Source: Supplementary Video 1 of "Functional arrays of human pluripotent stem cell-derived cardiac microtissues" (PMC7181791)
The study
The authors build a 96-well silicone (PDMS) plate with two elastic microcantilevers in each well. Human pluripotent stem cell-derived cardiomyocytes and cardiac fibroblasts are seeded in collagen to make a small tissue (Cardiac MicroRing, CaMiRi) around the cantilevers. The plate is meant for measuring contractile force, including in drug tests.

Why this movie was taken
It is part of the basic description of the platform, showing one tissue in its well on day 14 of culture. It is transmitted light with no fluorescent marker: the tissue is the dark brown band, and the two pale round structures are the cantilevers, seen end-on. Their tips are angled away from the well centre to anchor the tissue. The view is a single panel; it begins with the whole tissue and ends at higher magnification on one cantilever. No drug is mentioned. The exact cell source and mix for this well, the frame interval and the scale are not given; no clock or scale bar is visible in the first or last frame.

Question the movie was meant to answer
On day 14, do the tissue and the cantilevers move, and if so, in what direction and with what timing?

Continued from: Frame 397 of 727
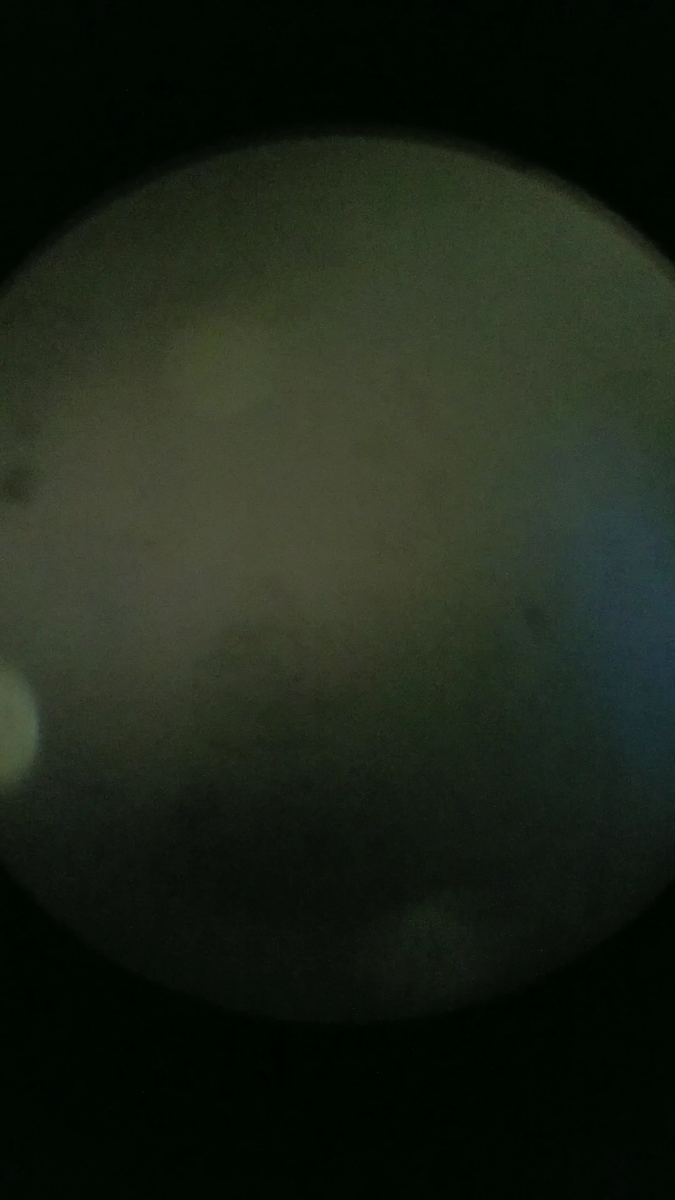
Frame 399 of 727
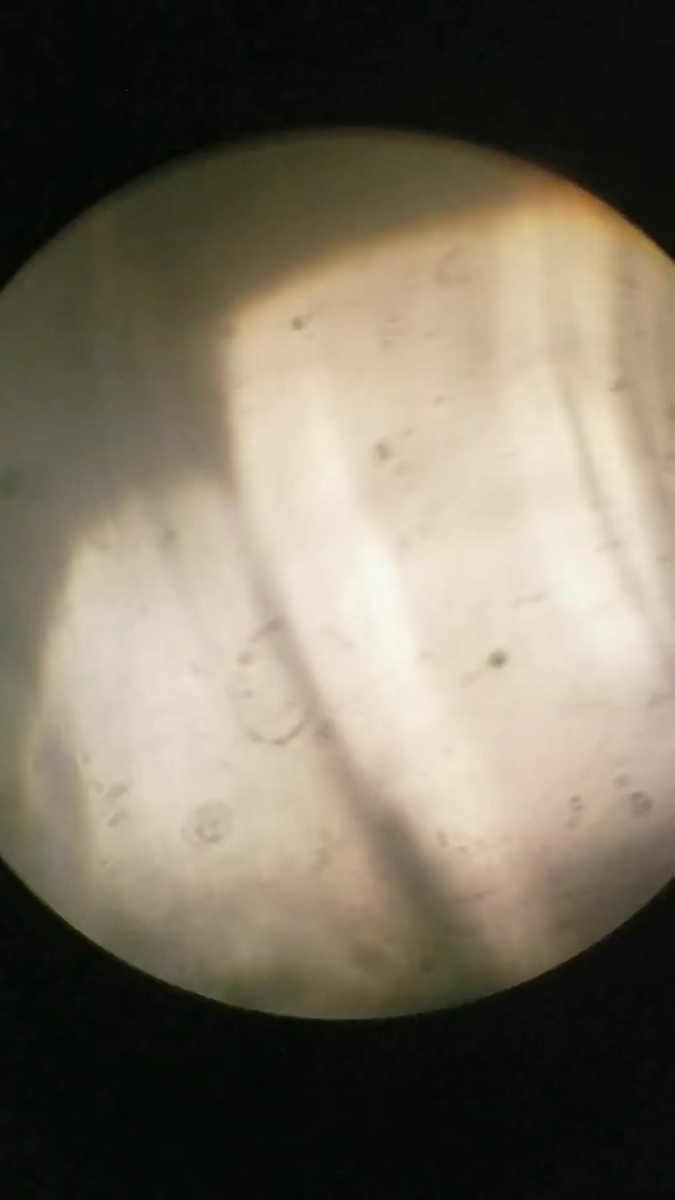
The ring's light path has been restored at what is probably the higher magnification, but its muscle cannot yet be identified, so contraction or relaxation still cannot be read. Within two frames the dim glow gives way to bright transmitted light crossed by soft-edged bands. The dark area and the narrow oblique streak could be defocused tissue, but silicone edges or the new lens still settling would look similar. No limb can be seen curving around a cantilever to decide between them.

The small, sharper specks and rounded outlines lie in a different plane from the blurred bands. They may be loose cells or debris on the well floor, or marks on the optics, and should not be taken as cardiomyocytes within the ring.

The sudden return of light reflects the optics, not muscle shortening. The cells are probably still cycling calcium and holding passive tension, but a new resting position must be found before any beat can be counted.

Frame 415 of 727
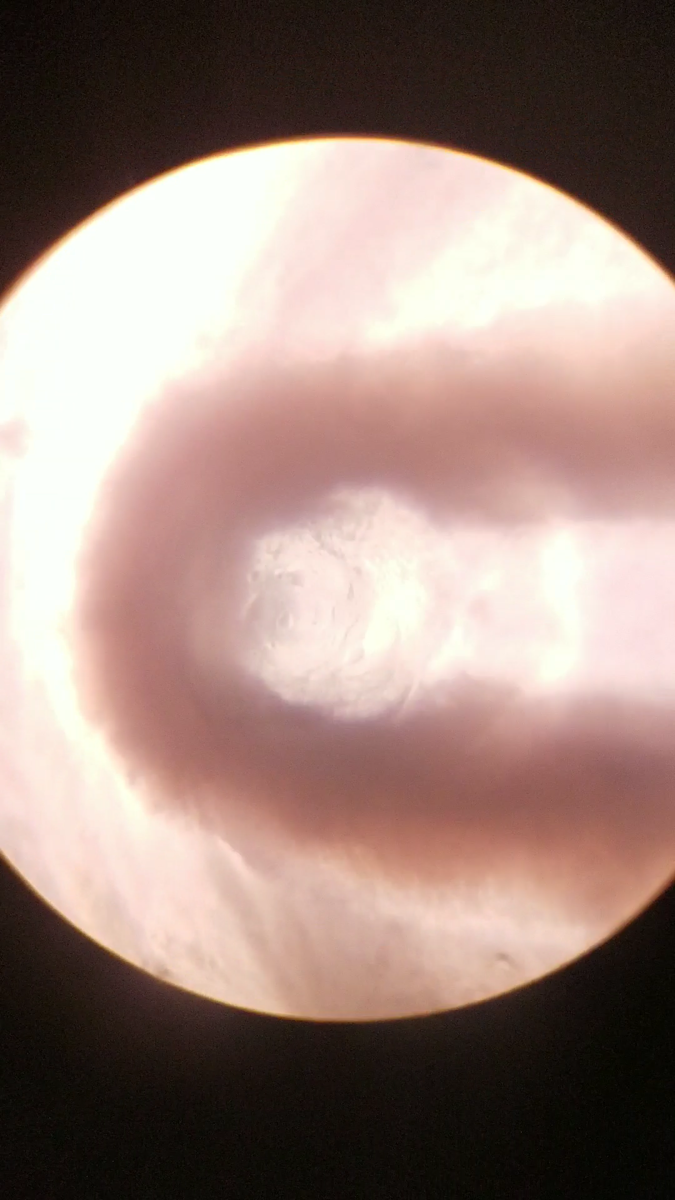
The ring reappears intact at higher magnification, with its muscle curving without a break around the outer side of one cantilever and continuing into two limbs. The band is about as thick at the bend as along the limbs, so at this end the earlier worry about hidden damage is eased: no tear or thinned neck is visible where the silicone presses hardest on the tissue. The inner edge fits closely against the cantilever, while the space between the limbs stays clear. Shortening of the limbs should therefore load the outer face and draw the tip toward the well centre, with collagen and fibroblasts probably carrying passive tension around the curve.

No beat can be counted yet. Between frames 412 and 415 the tissue and cantilever move together, mainly across the limbs, as expected from the well being re-centred and not from shortening. The contractile state here is unknown; once the view is still, a resting position can be set.

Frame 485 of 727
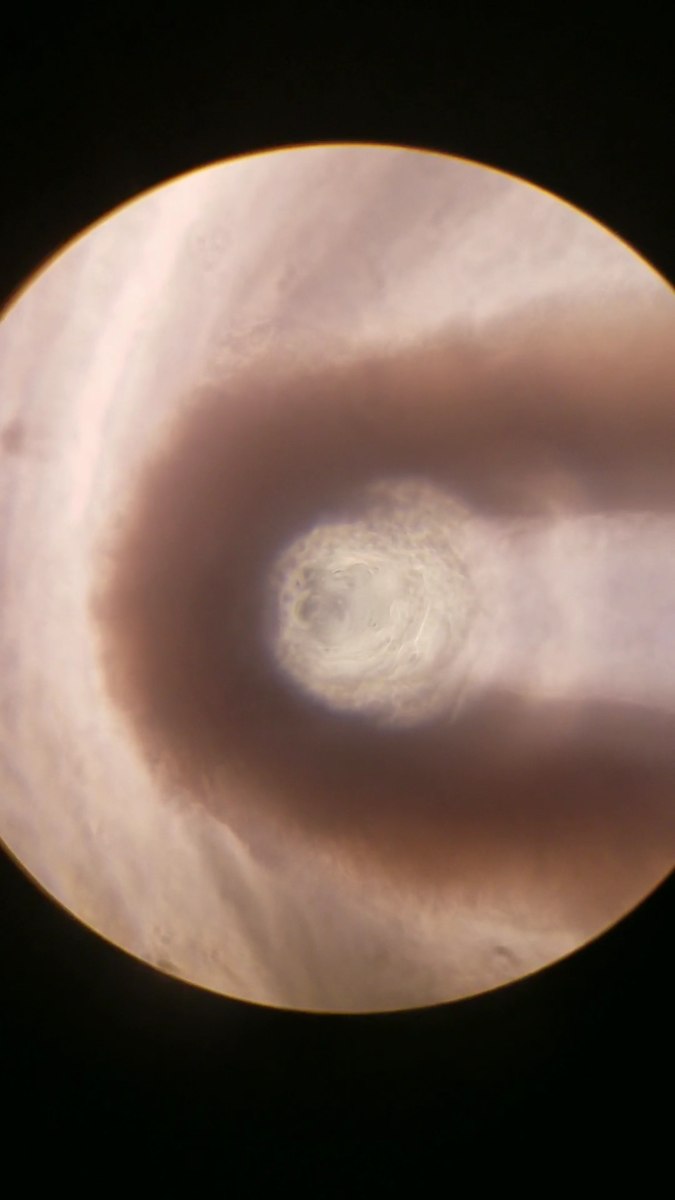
The ring contracts at the end of this interval, its first clear beat at higher magnification. From about frame 480 the limbs draw the muscle's outer edge and the cantilever tip toward the well centre, and by 485 they have moved a long way, while marks on the surrounding well floor stay nearly put, so this is shortening and not re-centring. Focus was adjusted between about 463 and 477, before the pull began, so it alters the tip's texture but cannot explain the one-way shift along the limbs.

Up to frame 479 the tip and outer edge show no beat, only the slow drift of refocusing, so they serve as the resting reference; frame 415 probably showed the relaxed ring too. The inward pull takes about five frames, fast enough for calcium-triggered sarcomere shortening and far too fast for fibroblast remodelling. The tip's outline looks rounder, consistent with the angled shaft being pulled more upright, though refocusing may contribute.

Relaxation has not yet been seen. This beat starts about 194 frames after the one that began near 286, roughly twice the first intervals, so one beat was probably hidden while the optics were changed.

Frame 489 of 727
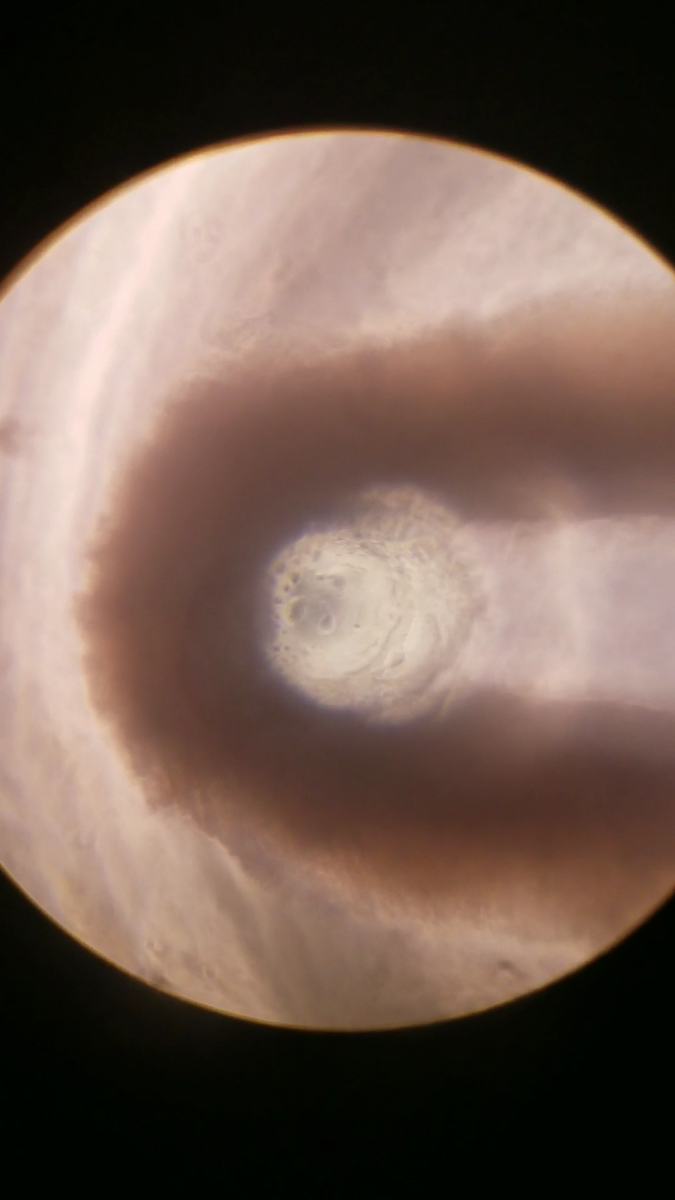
The ring is now relaxing from the beat it began before frame 485, supplying the relaxation phase that was missing at this magnification. The muscle's outer edge and the outer face of the cantilever tip move away from the well centre from frame 487 onward, closing part of the gap to nearby marks on the well floor. The whole view enlarges slightly as the optics shift, but that alone would widen this gap, so the outward return is real.

The tip's outer face comes back into clearer view, as expected if the angled shaft is tilting outward again. Probably calcium is being pumped back into stores and out of the cells, cross-bridges are detaching, and the bent silicone is pulling the limbs back to length.

Recovery is progressive over about four frames, so elastic recoil is probably paced by the muscle's own decline in force. At frame 489 the outer edge has covered only about half of the way back to where it rested before the beat, once the enlargement is allowed for, and the tip less than that. The ring is therefore still partly shortened.

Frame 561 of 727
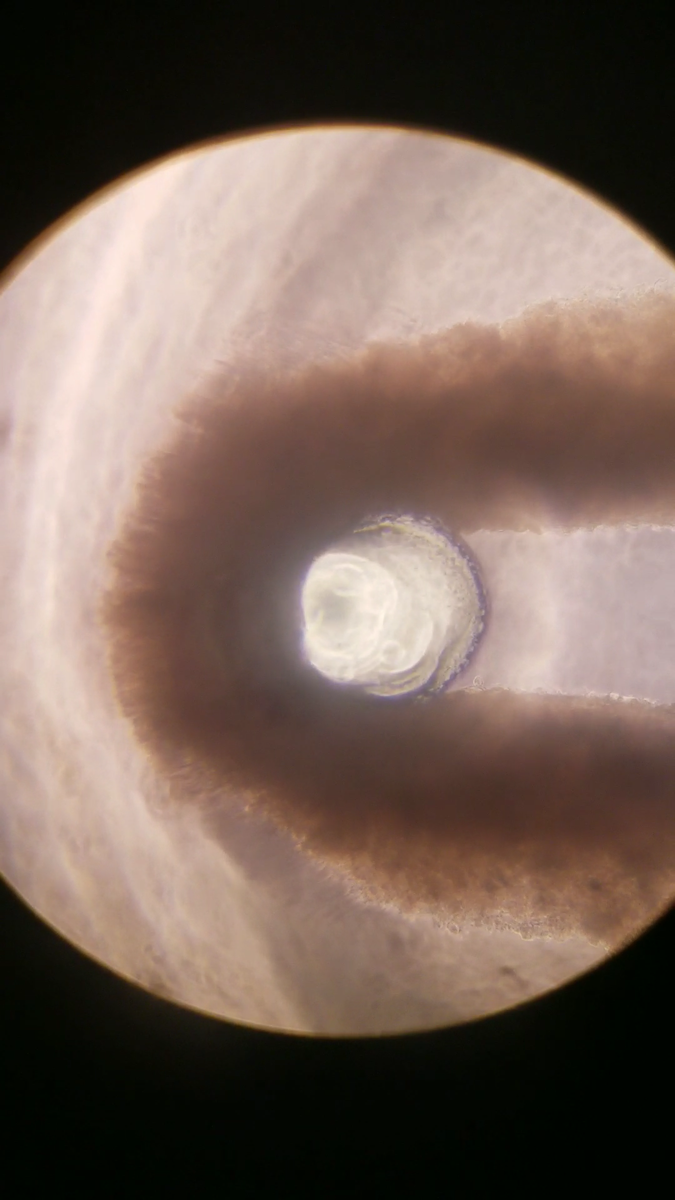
The ring finishes relaxing, rests and then beats again at this end, the two limbs pulling the cantilever tip inward with force that is probably shared around the bend. The outer edge keeps moving outward until about frame 495, so relaxation was indeed unfinished at 489. From then to 553 the tip and outer edge drift only slowly while the focus is changed. The altered outline is best explained by viewing a different level of the angled shaft, so cross-bridge force was probably low.

The new pull starts at about 554 and is strongest at 559. At 561 the muscle's outer edge and the tip's outer face still lie clearly closer to the well centre than at rest, while marks on the well floor stay put, and the first sign of return has appeared. Close to the peak, the tip's side nearest the centre has moved only about two-thirds as far as its outer face, again suggesting bending.

Shortening takes about five frames, as in the earlier beats. The beats at 480 and 554 begin about 74 frames apart with none between, close to the shortest earlier interval of 76, so the muscle now cycles faster than at the start. One such interval does not yet show a new regular rhythm.

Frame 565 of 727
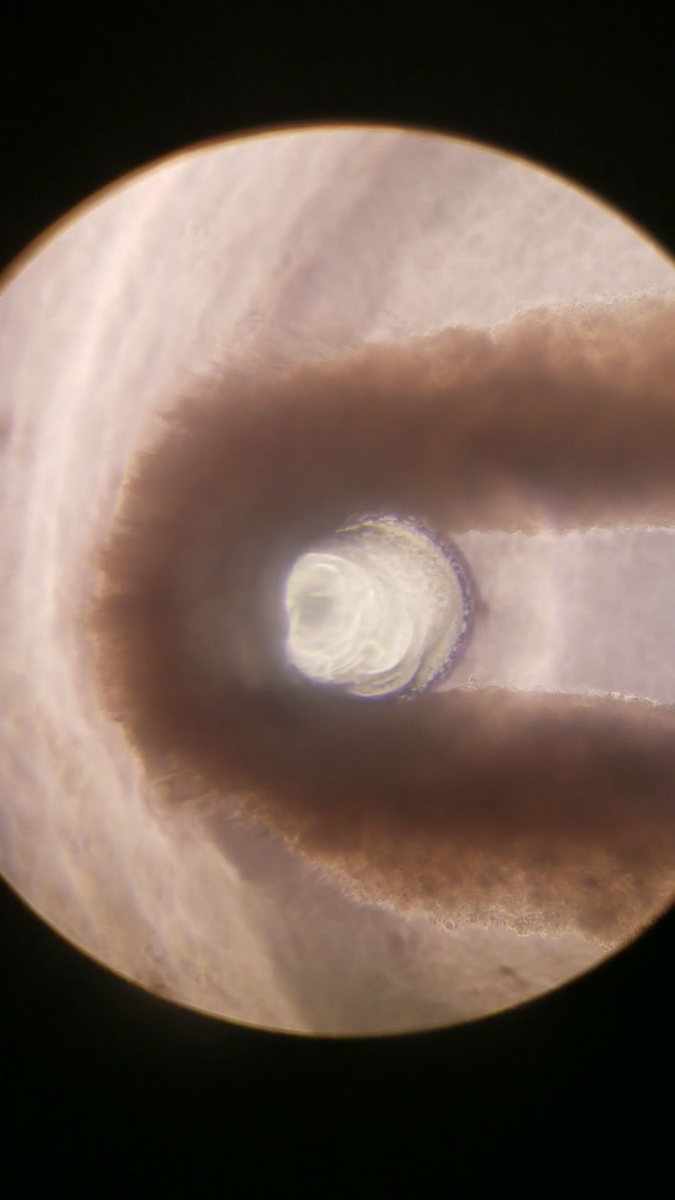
The ring now relaxes from the beat that peaked just before frame 561, and the bent silicone is pulling the muscle back to length. The tissue's outer edge and the cantilever tip move away from the well centre together while marks on the well floor stay put. Both limbs shift less further from the bend, as expected if they are lengthening and not being carried along by the stage.

The return starts slowly, speeds up after 563, and at 565 has brought the tip about half way back; it is still moving fast, so this is the middle of relaxation and not its end. Probably calcium is being cleared, and elastic recoil takes over once enough cross-bridges detach. From half-way in to half-way out, this beat lasts only about nine frames.

The side of the tip nearest the centre moves about two-thirds as far as its outer face at a steady focus, so the unequal movement is not just refocusing: the shaft bends or tilts, as expected with a fixed base.

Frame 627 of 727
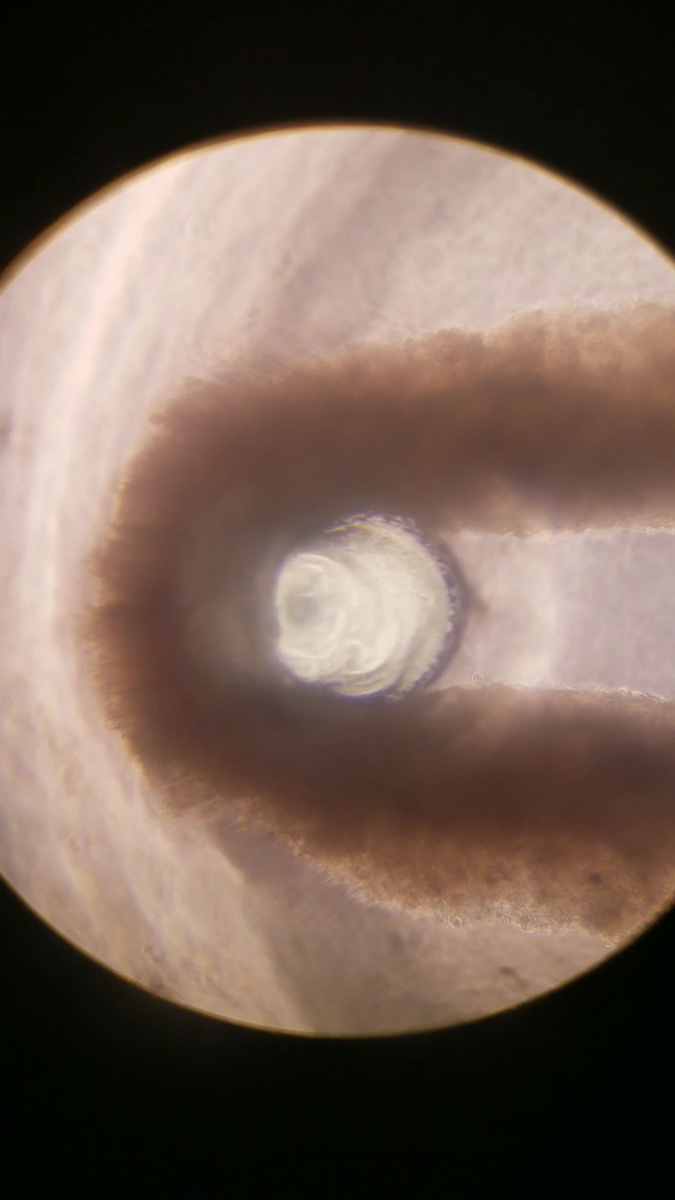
The ring finishes relaxing, rests, and begins another beat at the end of this interval. The cantilever tip and the muscle's outer edge keep moving away from the well centre until about frame 573, while the surrounding well floor stays put. The tip then holds almost the same position up to 625. That plateau is the resting length, where cross-bridge force is probably low and the bent silicone balances the passive pull of collagen and fibroblasts; pacemaker-like cells are probably drifting toward threshold meanwhile.

At frame 627 the tip's outer face has moved clearly toward the centre, its inner side about half as far, and its texture is blurred. With the tip at rest two frames earlier, this is the start of shortening and not the tail of a relaxation. The new beat begins near 626, about 72 frames after the one that began near 554, and no beat lies between. Together with the 74 frames before that, the muscle is now beating at a fairly even interval, shorter than the first two intervals.

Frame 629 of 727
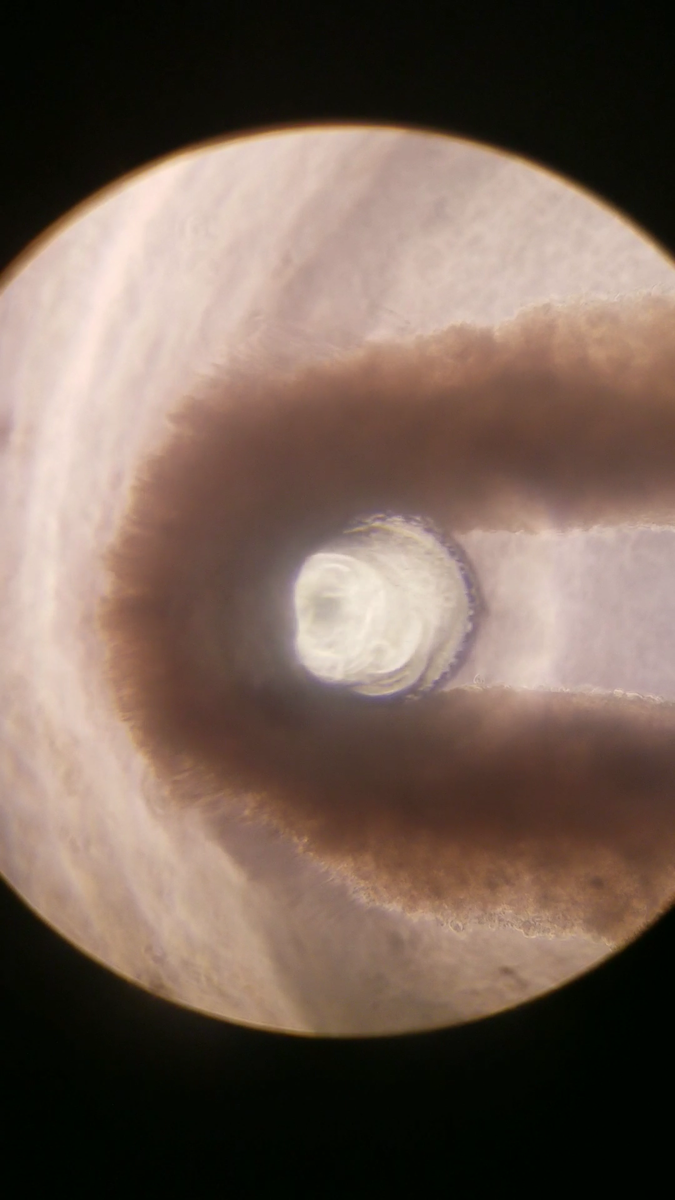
The ring is contracting, and the beat that was just starting at frame 627 is now well under way. Within two frames the cantilever tip's inward displacement nearly triples, reaching about three-quarters of the previous beat's full excursion, and the muscle's outer edge follows almost as far, while marks on the well floor stay put. That is quicker than the earlier recovery, which took ten frames or so. The contrast fits cardiomyocytes being activated almost together by calcium release, then relaxing more slowly as calcium is cleared.

The tip's side nearest the centre moves about two-thirds as far as its outer face while focus is steady, so the shaft bends or tilts as it is drawn in. The outer edges of both limbs bulge away from each other by a small amount, as expected when muscle shortens at constant volume; because they go in opposite directions and the floor is still, sideways drift is not the cause. This beat began about 72 frames after the previous one; peak shortening is not yet certain.

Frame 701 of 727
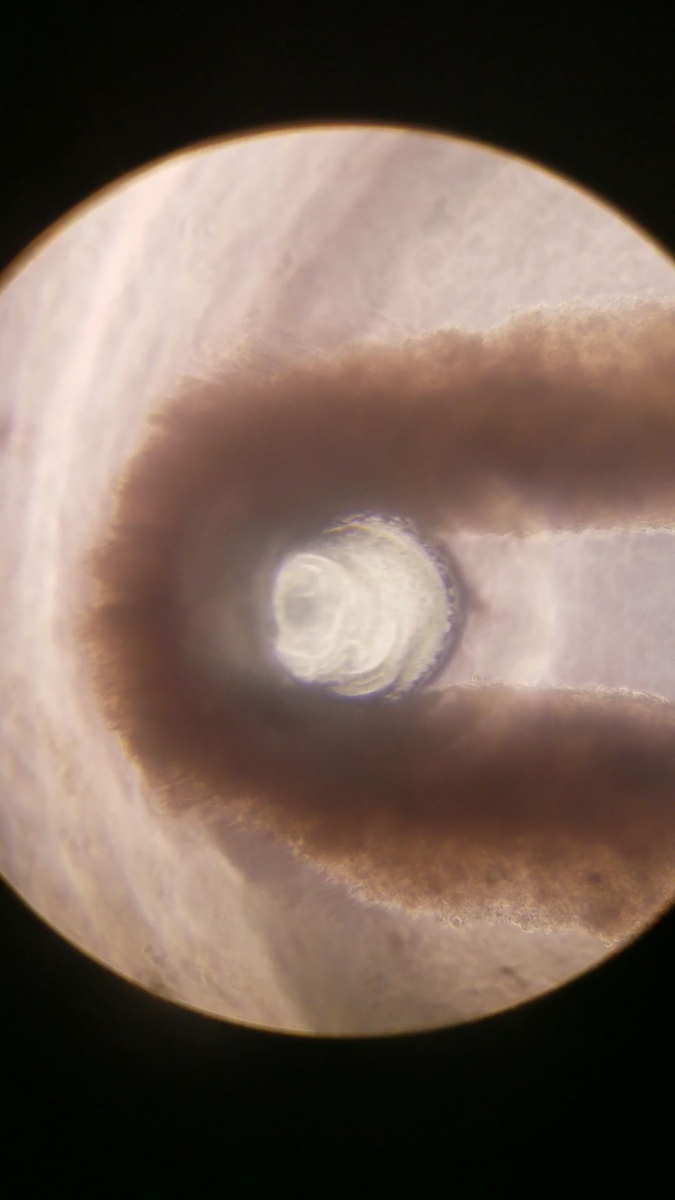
The ring completes the beat seen at 629, relaxes, rests, and is starting another contraction by 701. The cantilever tip reaches its innermost position at about 631–633, is half way back by about 638, has regained almost nine-tenths of its distance by 641, and is at rest by about 647, while the well floor stays put. This fast return with a short tail fits elastic recoil dominating first, with the last cross-bridges detaching as calcium is cleared.

The tip then holds still until 699, at a length probably set by silicone balancing passive tissue tension while pacemaker-like cells drift toward threshold. At 701 the tip's outer face shifts inward, its inner side about half as far, and the muscle's outer edge follows, much as at 627. Nothing else in view changes position, so focus or drift is unlikely, and this is the start of the next beat.

Its onset comes about 74 frames after that at 626. With the preceding 74 and 72, and no beat in between, this is a fairly regular and probably spontaneous rhythm, faster than at the start of the movie.

